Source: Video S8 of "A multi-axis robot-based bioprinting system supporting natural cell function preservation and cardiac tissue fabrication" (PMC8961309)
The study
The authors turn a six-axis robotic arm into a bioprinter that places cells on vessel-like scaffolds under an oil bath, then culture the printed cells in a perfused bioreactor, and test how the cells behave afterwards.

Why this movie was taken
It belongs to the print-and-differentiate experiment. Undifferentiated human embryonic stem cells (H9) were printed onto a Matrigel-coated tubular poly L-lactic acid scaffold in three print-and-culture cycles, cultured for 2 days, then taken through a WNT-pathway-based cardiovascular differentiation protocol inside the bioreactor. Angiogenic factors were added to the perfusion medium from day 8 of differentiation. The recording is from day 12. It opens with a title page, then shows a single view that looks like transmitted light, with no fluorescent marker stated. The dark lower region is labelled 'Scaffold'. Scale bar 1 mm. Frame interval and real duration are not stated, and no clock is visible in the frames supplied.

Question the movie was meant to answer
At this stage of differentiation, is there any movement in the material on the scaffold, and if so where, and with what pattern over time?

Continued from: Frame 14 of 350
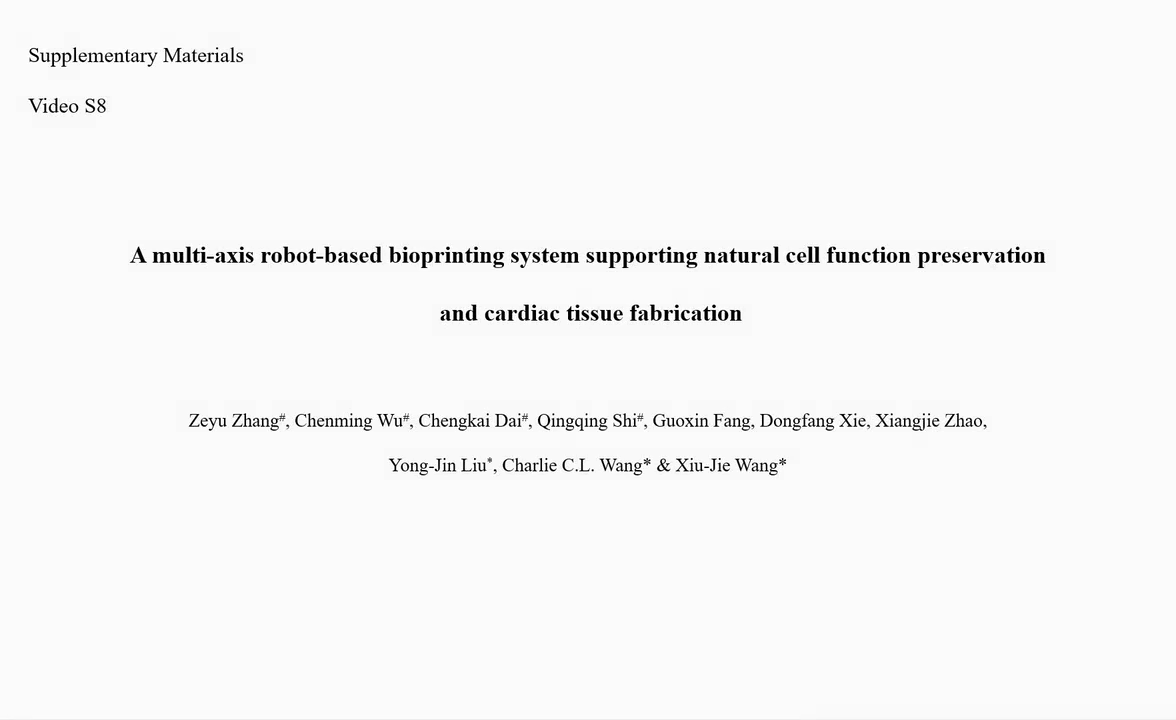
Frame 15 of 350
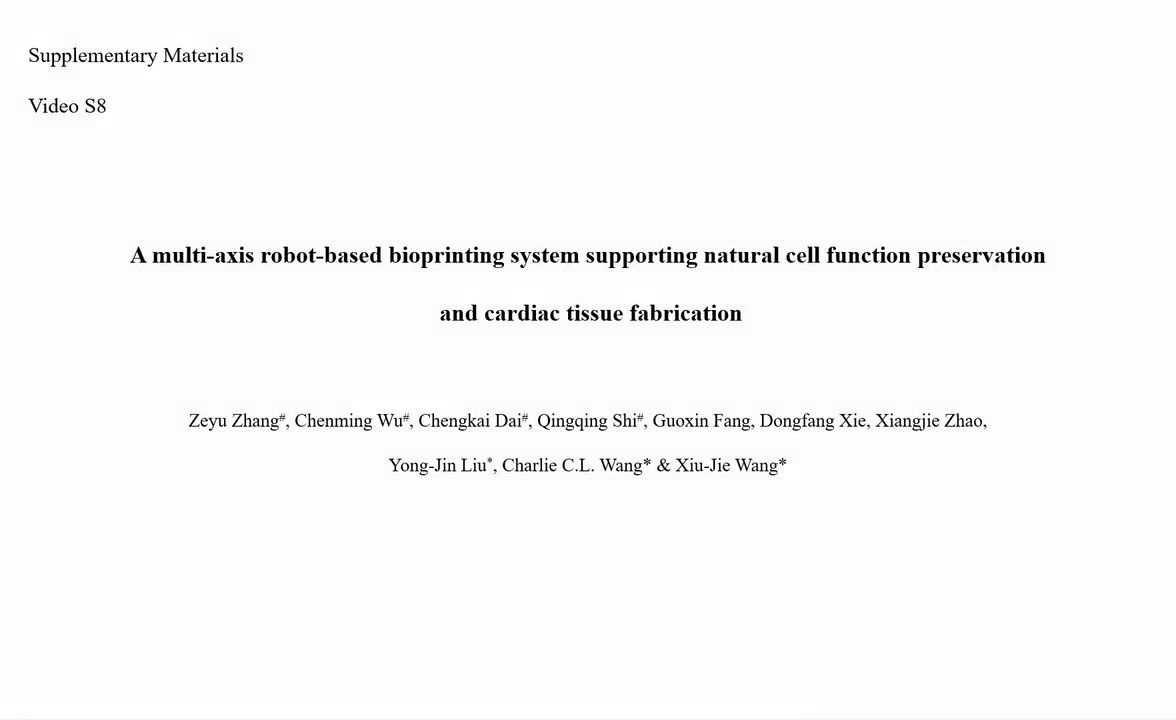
The day-12 tissue is still out of view: the title page is essentially unchanged, with its fade-in all but complete, so this interval records nothing of the cells. Whether the differentiated H9 cells on the scaffold contract on their own, stay quiet or are only moved by the medium remains untested, and there is still no resting outline of tissue against scaffold from which to judge a beat.

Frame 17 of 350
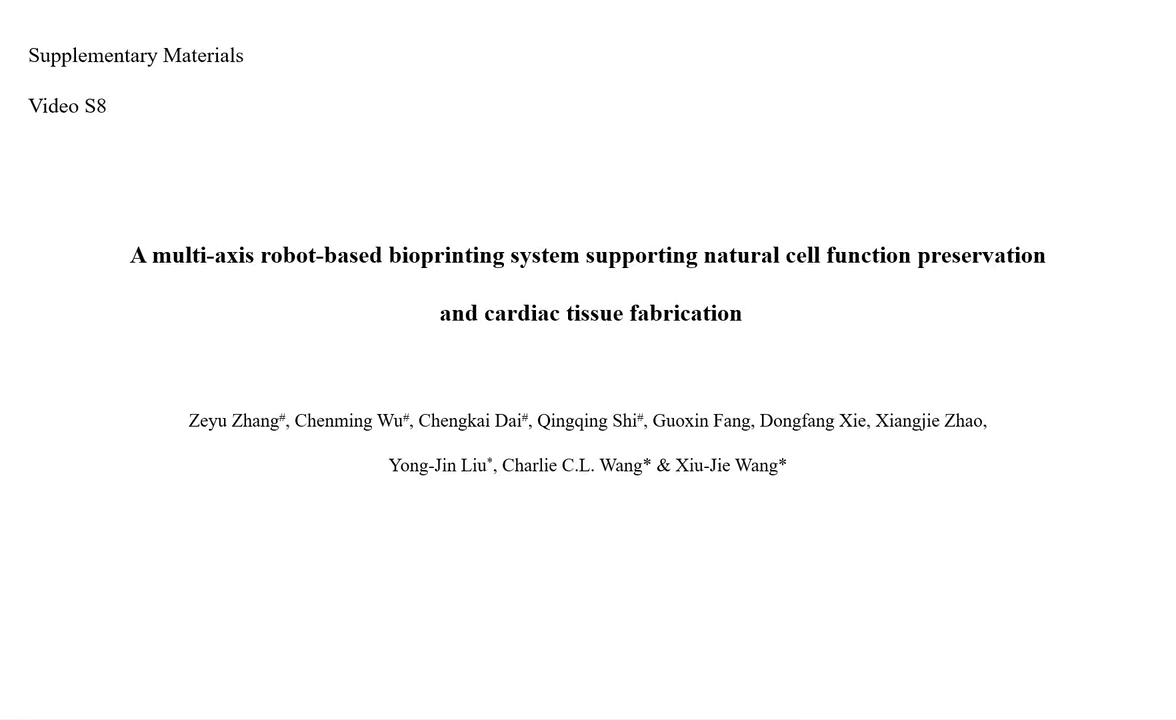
The printed cells have still not come into view: the title page has settled at full brightness and does not change over this interval, so nothing about the day-12 tissue can be read from it. Whether the differentiated H9 cells contract spontaneously, stay quiescent or are only displaced by the medium remains untested until the tissue and scaffold appear together.

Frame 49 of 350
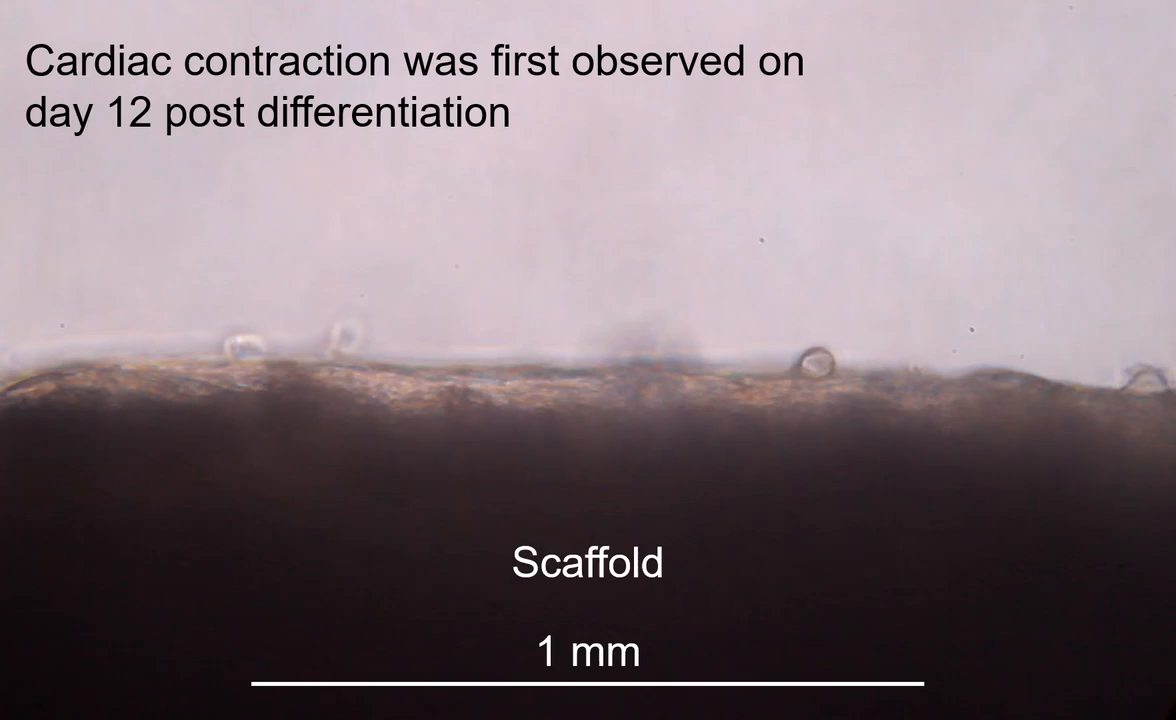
The differentiated H9 cells now appear to form a thin, continuous layer along the edge of the scaffold, seen in profile. The translucent, fibrous-looking band is roughly 50 to 100 µm deep by the scale bar, enough for several cell layers, as three rounds of printing plus growth could give. Some of that depth may be Matrigel or the scaffold's own fibres, since the polymer blocks the light and hides whatever lies deeper. The band's smooth outer boundary suggests cells held together by junctions and matrix, a continuity that cardiomyocytes would need to pass excitation and pull on one another.

Rounded bodies about 50 µm across sit on the surface. They are too large for typical single cells and are probably small aggregates, cysts or bubbles; their displacement could later reveal movement of the layer beneath.

The caption's "cardiac contraction" is the authors' claim. This first view of the tissue supplies a reference outline but shows no beat, and its contraction phase is unknown.

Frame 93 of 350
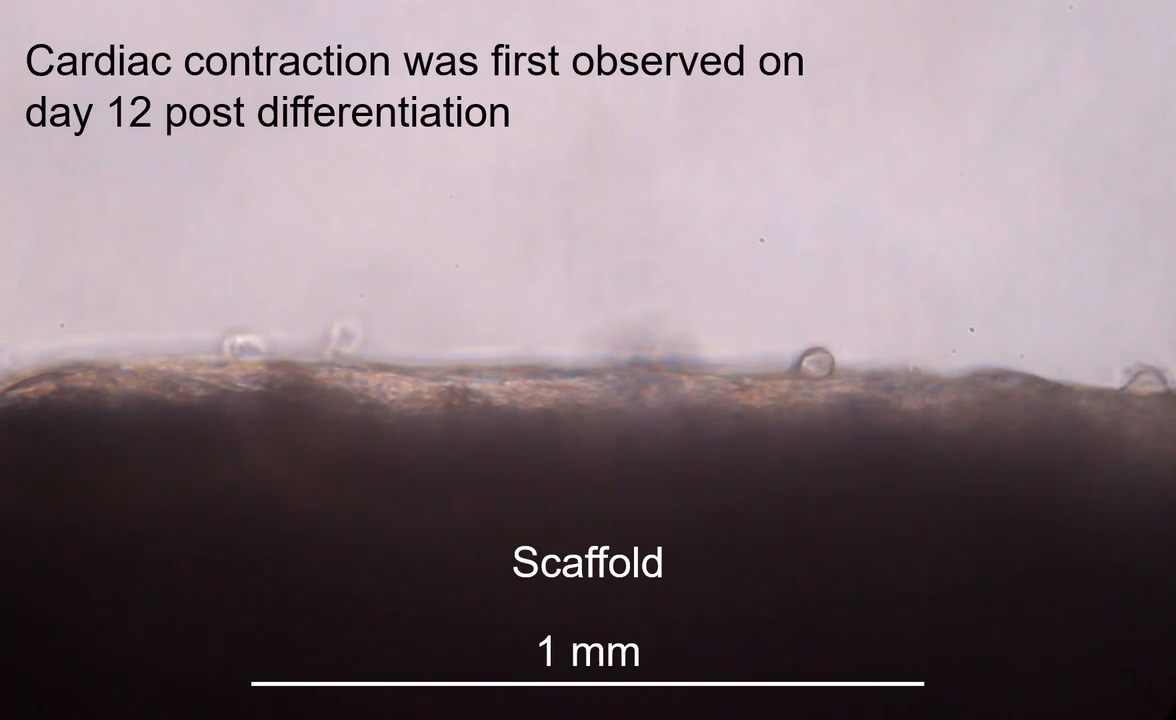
The cell layer makes one brief twitch and recovers its shape, the first sign here that part of it contracts by itself. From frame 67 or 68 the outer boundary dips toward the scaffold, peaks at 69 and is nearly back by 75: about two frames in, about six out. The dip is only 1 to 1.7 µm where the layer moves most, between the paired bodies and the blurred mound, and about half that toward the far end. At the same moment the nearer of the paired bodies and the body at the far end, more than 1 mm apart, draw together by about 1.7 µm and then separate again.

This convergence matters, because a jolt or drift would carry all the bodies the same way. A fast pull and slower recovery, shared along the edge, are what coupled cardiomyocytes would give: calcium release shortens the sarcomeres quickly, and relaxation waits for calcium to be cleared. The pull is probably small because few cells are contractile or because stiff polymer and passive neighbours resist it. One twitch is not yet a rhythm, a flow pulse that strained the layer is hard to exclude, and nothing here marks the cells as cardiac.

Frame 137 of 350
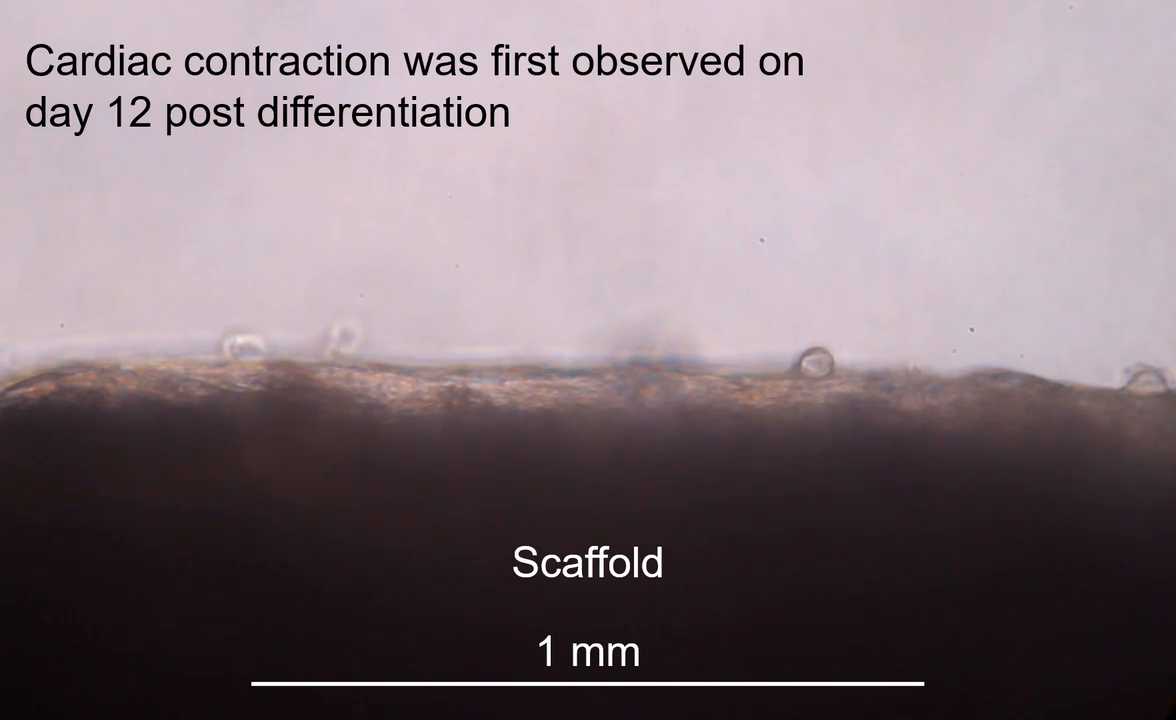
The cell layer rests through this interval, with no shortening and recoil. The outer boundary holds its position toward and away from the scaffold to within about 0.1 µm, and the surface bodies keep their spacing, so a twitch like the one at frame 69 would have stood out.

A faint side-to-side tremor of a few tenths of a micrometre runs about every eight frames, but the bodies along the whole edge share it and do not converge. It is therefore probably vibration or a pulse in the perfusion moving the construct, or motion of the camera, and not contraction. If the earlier twitch came from cardiomyocytes, their pacemaking is slow at this stage: cells stay in diastole for many times the length of the twitch while the membrane drifts back to threshold. The full return to rest also shows that the earlier pull left no lasting deformation.

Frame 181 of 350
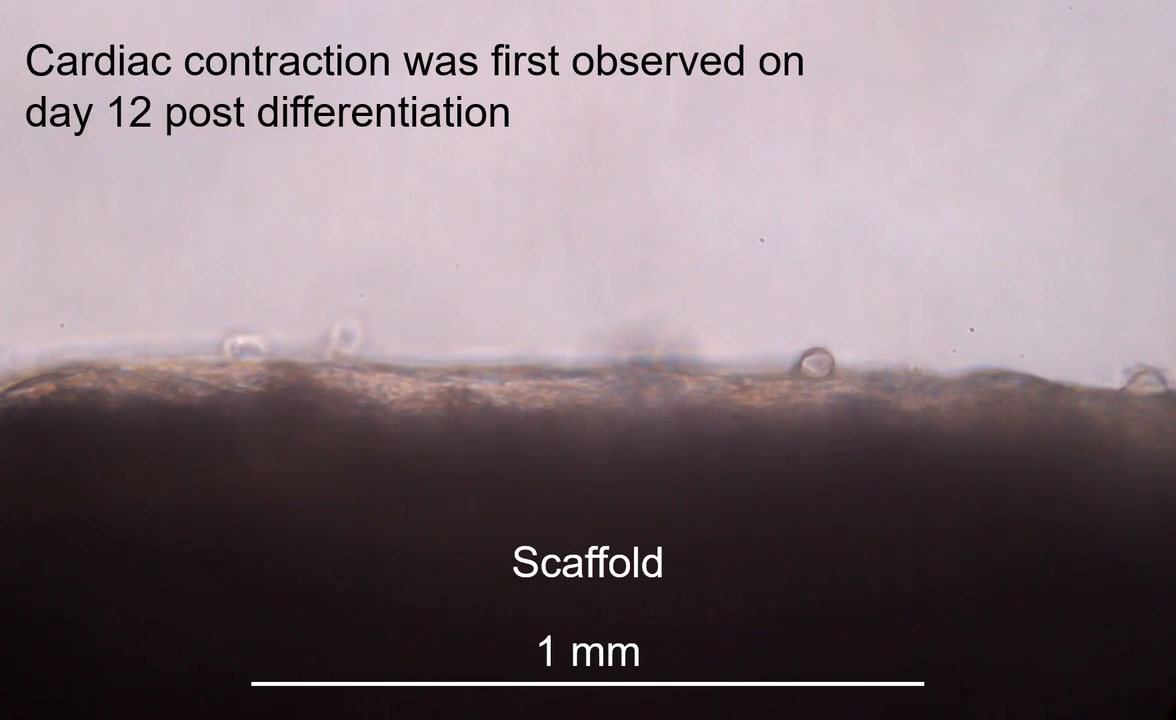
The cell layer rests for almost the whole interval and then starts to contract again at its very end. Until frame 180 the boundary and the surface bodies hold their spacing. At 181 the boundary moves toward the scaffold by roughly half a micrometre along its whole visible length within a single frame, and the outlying bodies begin to draw together. The slight change in the far-end body at this moment belongs to that movement.

The onset has the same direction and the same broad reach as the twitch at frame 69, after a rest of more than 100 frames. That repetition makes spontaneous activity of coupled cardiomyocytes more likely than a single knock, because excitation passing through gap junctions would recruit the layer almost together. No travelling wave can be resolved at this frame spacing, so where the beat starts is unknown, and cell identity still rests on the movement alone.

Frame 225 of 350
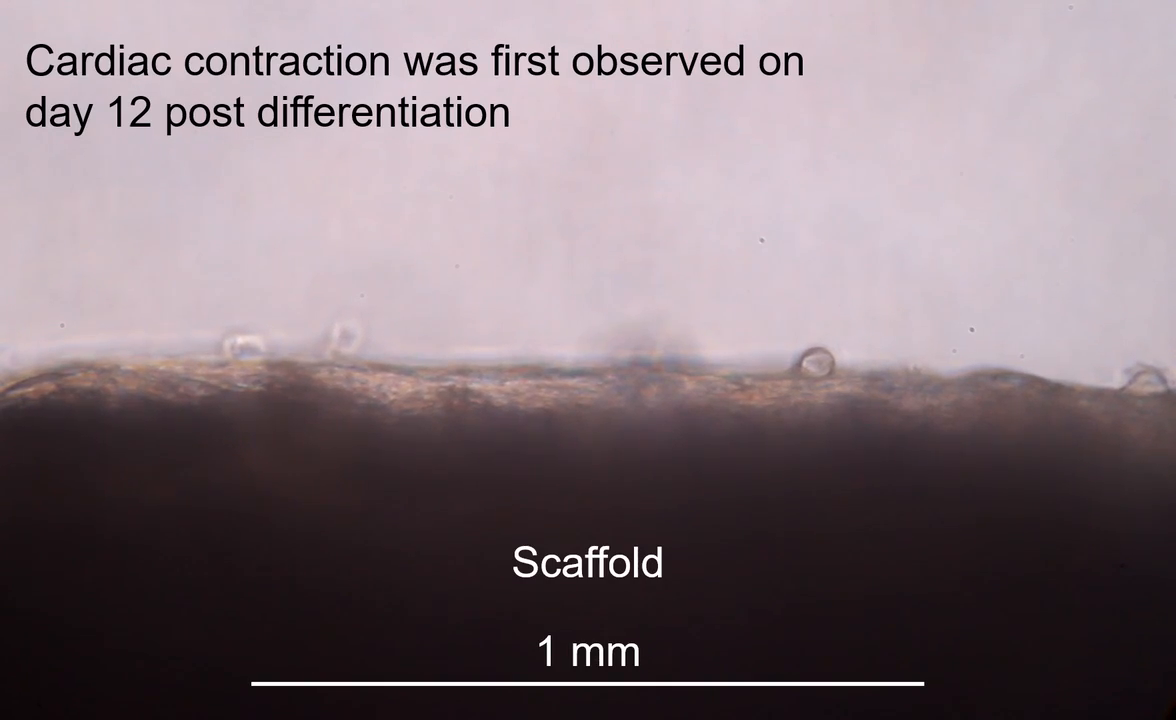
The cell layer completes its second twitch and returns to rest. The pull toward the scaffold peaks at frame 182, then eases over about ten frames and is largely gone by 190 to 191. It again reaches about 1 to 1.6 µm between the paired bodies and the mound, and falls to less than 1 µm toward the far end. The nearer of the paired bodies and the far-end body come together by nearly 2 µm and part again. The layer then stays quiet to 225.

The same places move most and by similar amounts in both twitches, which suggests the same contractile cells drive them, with stiffer or passive material elsewhere being dragged along. The fast rise and slower decay again fit sarcomere shortening followed by calcium removal. Peaks at 69 and 182 lie 113 frames apart; with the real frame interval unknown, that gives no rate in beats per minute. The steady baseline afterwards shows that the layer recoils elastically and stays attached.

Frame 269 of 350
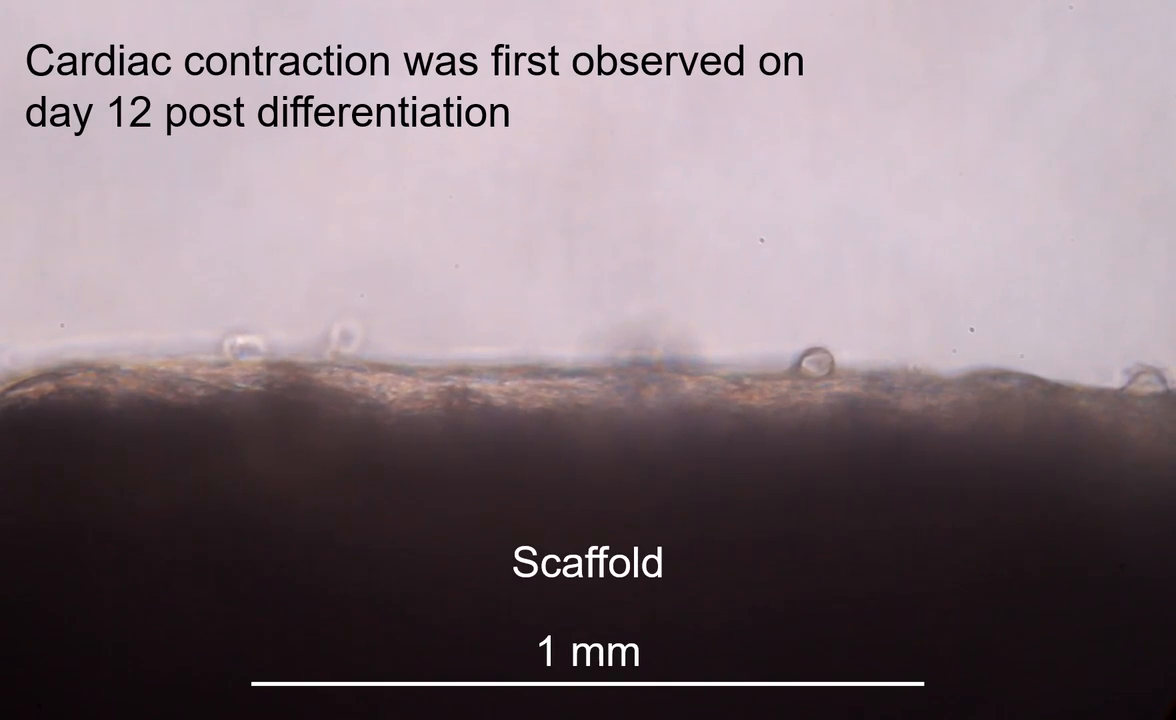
The cell layer rests until frame 261 and then twitches a third time. The boundary moves toward the scaffold from 262, stays near its peak at 263 to 265 and has largely relaxed by 269. The inward pull is again greatest between the paired bodies and the mound, at about 1.2 to 1.5 µm, and only about 0.3 to 0.5 µm toward the far end. The nearer of the paired bodies and the far-end body again approach by a little under 2 µm, although this time the whole view also shifts slightly sideways.

Three twitches with the same direction, similar reach and full recovery make a repeated, self-generated contraction the best reading, and probably a cardiac one given the protocol. The peaks are 113 and then about 82 frames apart, so the beat recurs but is not shown to be regular. In young cardiomyocytes, immature pacemaking currents or intermittent capture of the layer by one focus could produce such uneven intervals.

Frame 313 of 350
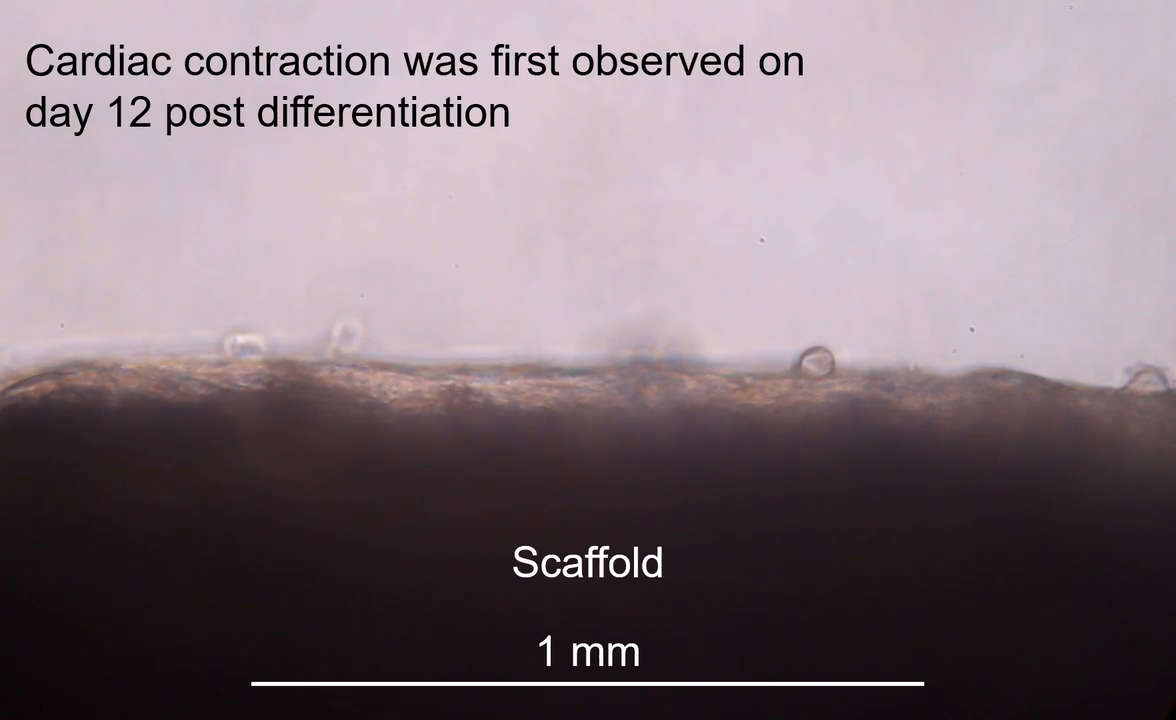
The cell layer finishes relaxing and does not twitch again in this interval, but the whole visible edge shifts. Between frames 278 and 284 the boundary moves outward, away from the scaffold, by about 1 to 2 µm and sideways by about 1 µm, and it stays there. The surface bodies travel together and keep their spacing along the layer, unlike their convergence in the twitches, and the movement is not reversed within a few frames.

This is probably a small displacement or tilt of the construct, from handling, a change in perfusion or settling of the scaffold. It is not cell shortening, and a slow release of tension in the layer is a less likely cause because the bodies do not spread apart. The slight difference around the paired bodies at 313 belongs to this new position and does not mark a separate beating focus. The earlier twitches keep their meaning, since they were brief, returned to rest and strained the layer.

